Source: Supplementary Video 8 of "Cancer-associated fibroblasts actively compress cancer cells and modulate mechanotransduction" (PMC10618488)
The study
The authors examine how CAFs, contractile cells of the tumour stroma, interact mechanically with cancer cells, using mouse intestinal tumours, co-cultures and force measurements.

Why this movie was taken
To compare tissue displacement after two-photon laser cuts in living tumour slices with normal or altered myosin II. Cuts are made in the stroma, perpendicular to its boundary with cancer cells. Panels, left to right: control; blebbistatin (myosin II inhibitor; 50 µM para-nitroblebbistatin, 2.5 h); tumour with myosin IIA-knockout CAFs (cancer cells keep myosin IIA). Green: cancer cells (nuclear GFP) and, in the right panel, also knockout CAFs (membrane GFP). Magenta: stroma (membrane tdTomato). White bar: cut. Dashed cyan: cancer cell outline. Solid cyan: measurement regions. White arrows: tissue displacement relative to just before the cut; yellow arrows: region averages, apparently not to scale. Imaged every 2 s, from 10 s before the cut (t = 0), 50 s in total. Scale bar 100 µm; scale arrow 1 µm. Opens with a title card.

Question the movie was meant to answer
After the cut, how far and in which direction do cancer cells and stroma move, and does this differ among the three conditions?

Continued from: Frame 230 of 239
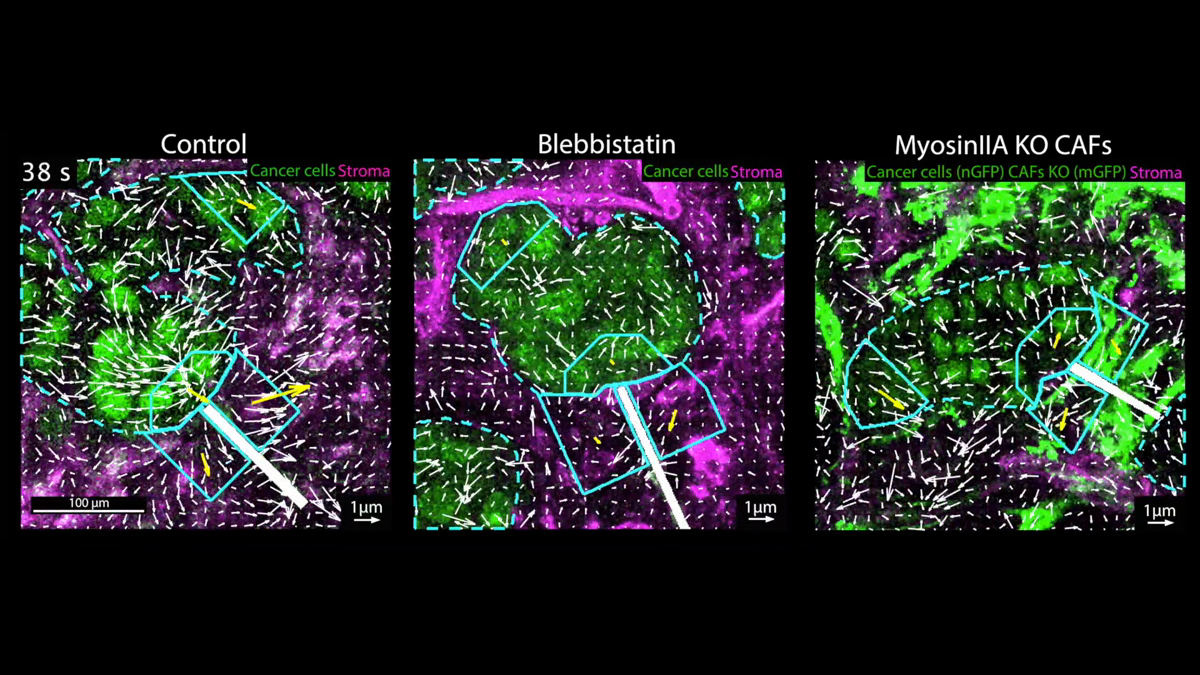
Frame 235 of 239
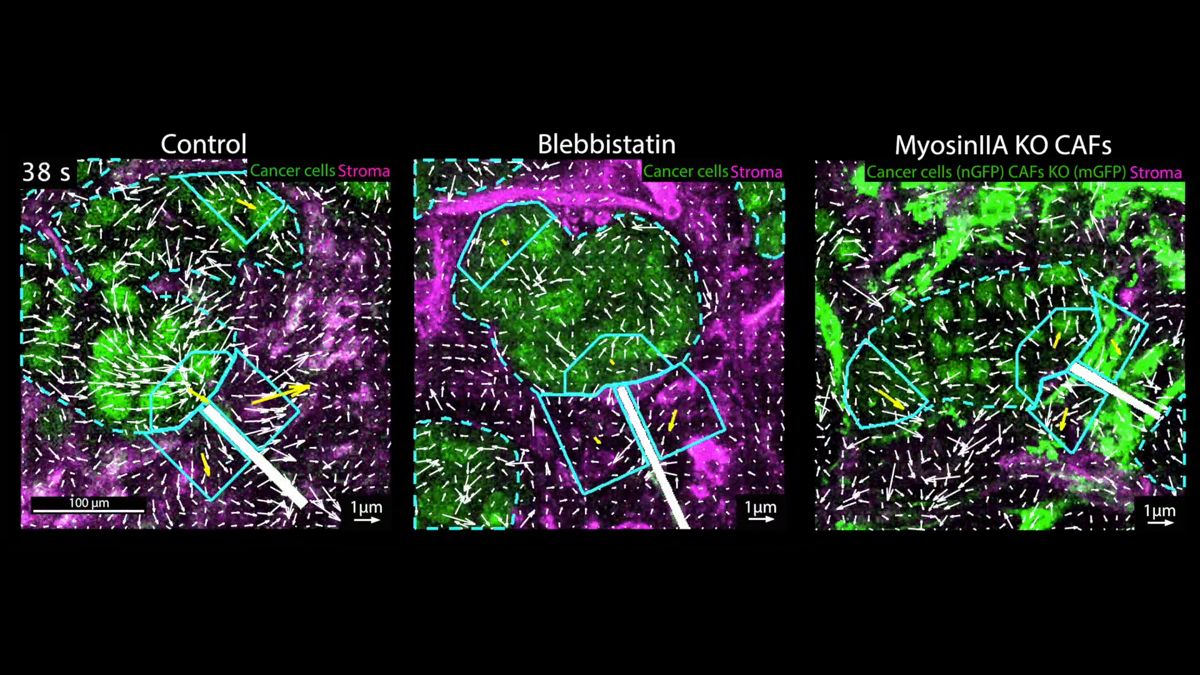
No tissue moved over this interval: the clock stays at 38 s and every displacement is unchanged, with one control flank fully recoiled, the other only weakly so, and deeper cancer cells still displaced toward the opening.

Taken together, the control behaves like a cluster held under compression by a tensed stromal layer, which released most of its stored tension within 2 s. By 38 s one flank and the cancer cells' near-cut average have lost much of their displacement, but the layer has not closed. With blebbistatin, neither flank recoil nor steady decompression appeared, and one flank drifted toward the cut instead, so the stress probably depends on myosin II activity, though the drug cannot say in which cells. The knockout points to CAFs: its cancer cells keep myosin IIA, yet showed no sustained release. The flank full of recombined CAFs did not retract; only the flank with few of them did, perhaps from remaining myosin-competent stroma, matrix or local drift. With one tumour slice shown per condition and an apparently shorter knockout cut, the movie supports that explanation without establishing it alone.

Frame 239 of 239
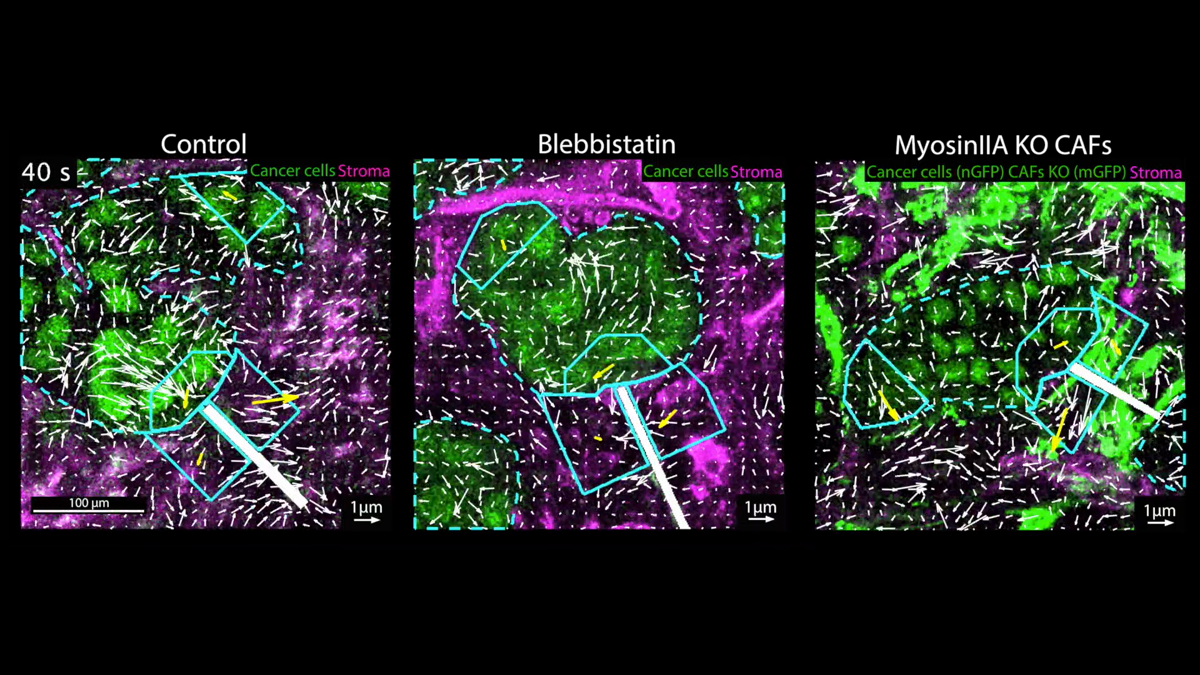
At 40 s the control tumour still looks decompressed deep in the cluster, while the effect beside the cut has weakened. Deeper GFP-positive cells converge on the mouth of the cut with long displacements, but the near-cut average is short and swings toward one flank, perhaps because cells entering from different sides partly cancel. One stromal flank stays clearly retracted, though less than at 38 s; the other's average is now short, pointing away from the cut. The stroma could be relaxing slowly back, but the gap does not close, and averages have dipped and recovered before.

With blebbistatin, cancer cells at the cut and one flank shift in roughly the same oblique direction. That flank has lain displaced toward the cut, opposite to recoil, since 6 s, so shared local drift fits better than released tension.

In the knockout tumour, the retracting flank's average lengthens, which keeps residual stromal tension plausible, yet nearby cancer cells barely move and the flank rich in recombined CAFs still shifts along and toward the cut. The distant region's displacement persists this time, so local slice movement now seems likelier there than a one-frame tracking error.

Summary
In a living intestinal tumour slice, CAFs and matrix seem to form a connected stromal layer that carries tension and compresses the cancer cells it encloses. From −8 s to the cut all three tumours stayed near balance, with displacements that kept changing direction. After the cut at 0 s, both control stromal flanks retracted by 2 s, while cancer cells at the cut moved toward the opening and coherent displacement spread deeper by 6 to 10 s. This fits fast elastic recoil followed by decompression. One flank then held its full retraction to 38 s; the other fluctuated and lost more than half of its own, and the average beside the cut fell to about a third after 32 s, although deeper cancer cells still converged on the opening at 40 s. With blebbistatin no recoil appeared: one flank hardly moved and the other drifted toward the cut, so the stored tension probably needs myosin II activity. With knockout CAFs, the flank filled with recombined CAFs did not retract, the flank with few of them did so modestly, and cancer cells showed no release. This suggests that CAF myosin IIA supplies much of the squeezing force.

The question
The movie answers partly. In control, individual displacements near the cut reach about a micrometre: stroma moves away from the cut on both sides and cancer cells move toward and along it (frames 150, 182, 212). The separation of the two flanks, averaged over 2 to 40 s, is about three times that in the knockout, while with blebbistatin it is slightly reversed. The cancer cells' near-cut average has no lasting direction in either perturbed tumour; knockout cells in the nearer half of the cluster even shift slightly away (frames 200–239). A second untreated tumour in the paper's Movie 7, cut the same way, shows the same lasting flank recoil but a much smaller cancer cell movement toward the cut. Stromal recoil is therefore the firmer result, and the size of decompression probably varies between tumours. Exact sizes remain uncertain: one slice per condition here, an apparently shorter knockout cut, cancer cell averages that could be nearly as large before the cut as after it (−6 s in control), and average arrows drawn longer than the individual ones.

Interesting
First, control cancer cells move coherently deeper in the cluster after the stroma has already recoiled, and keep that displacement while the average at the cut declines. Viscous drag between cells could delay the spread of pressure relief. Confidence is moderate; faster imaging, with and without weakened cadherin adhesion, could measure the delay with distance.

Second, the two knockout flanks differ: membrane-GFP CAFs fill about two thirds of the flank that does not retract but less than a fifth of the one that does. Tension may persist where fewer CAFs lack myosin IIA, yet be too poorly connected around the cluster to compress it. Confidence is low, because both flanks also share a small movement and the retracting one is dim. Relating recoil to the recombined fraction over many matched cuts, with staining for myosin IIA and IIB, would test this.

Third, small aligned displacements reach control stroma beyond the measured flank and are still present from 28 to 40 s, suggesting that tension is shared through a continuous network. Confidence is moderate to low, since the farthest stroma aligns late and slow drift could contribute. Cuts at increasing distances from the cluster, before and after brief collagenase treatment, could map its reach and matrix dependence.

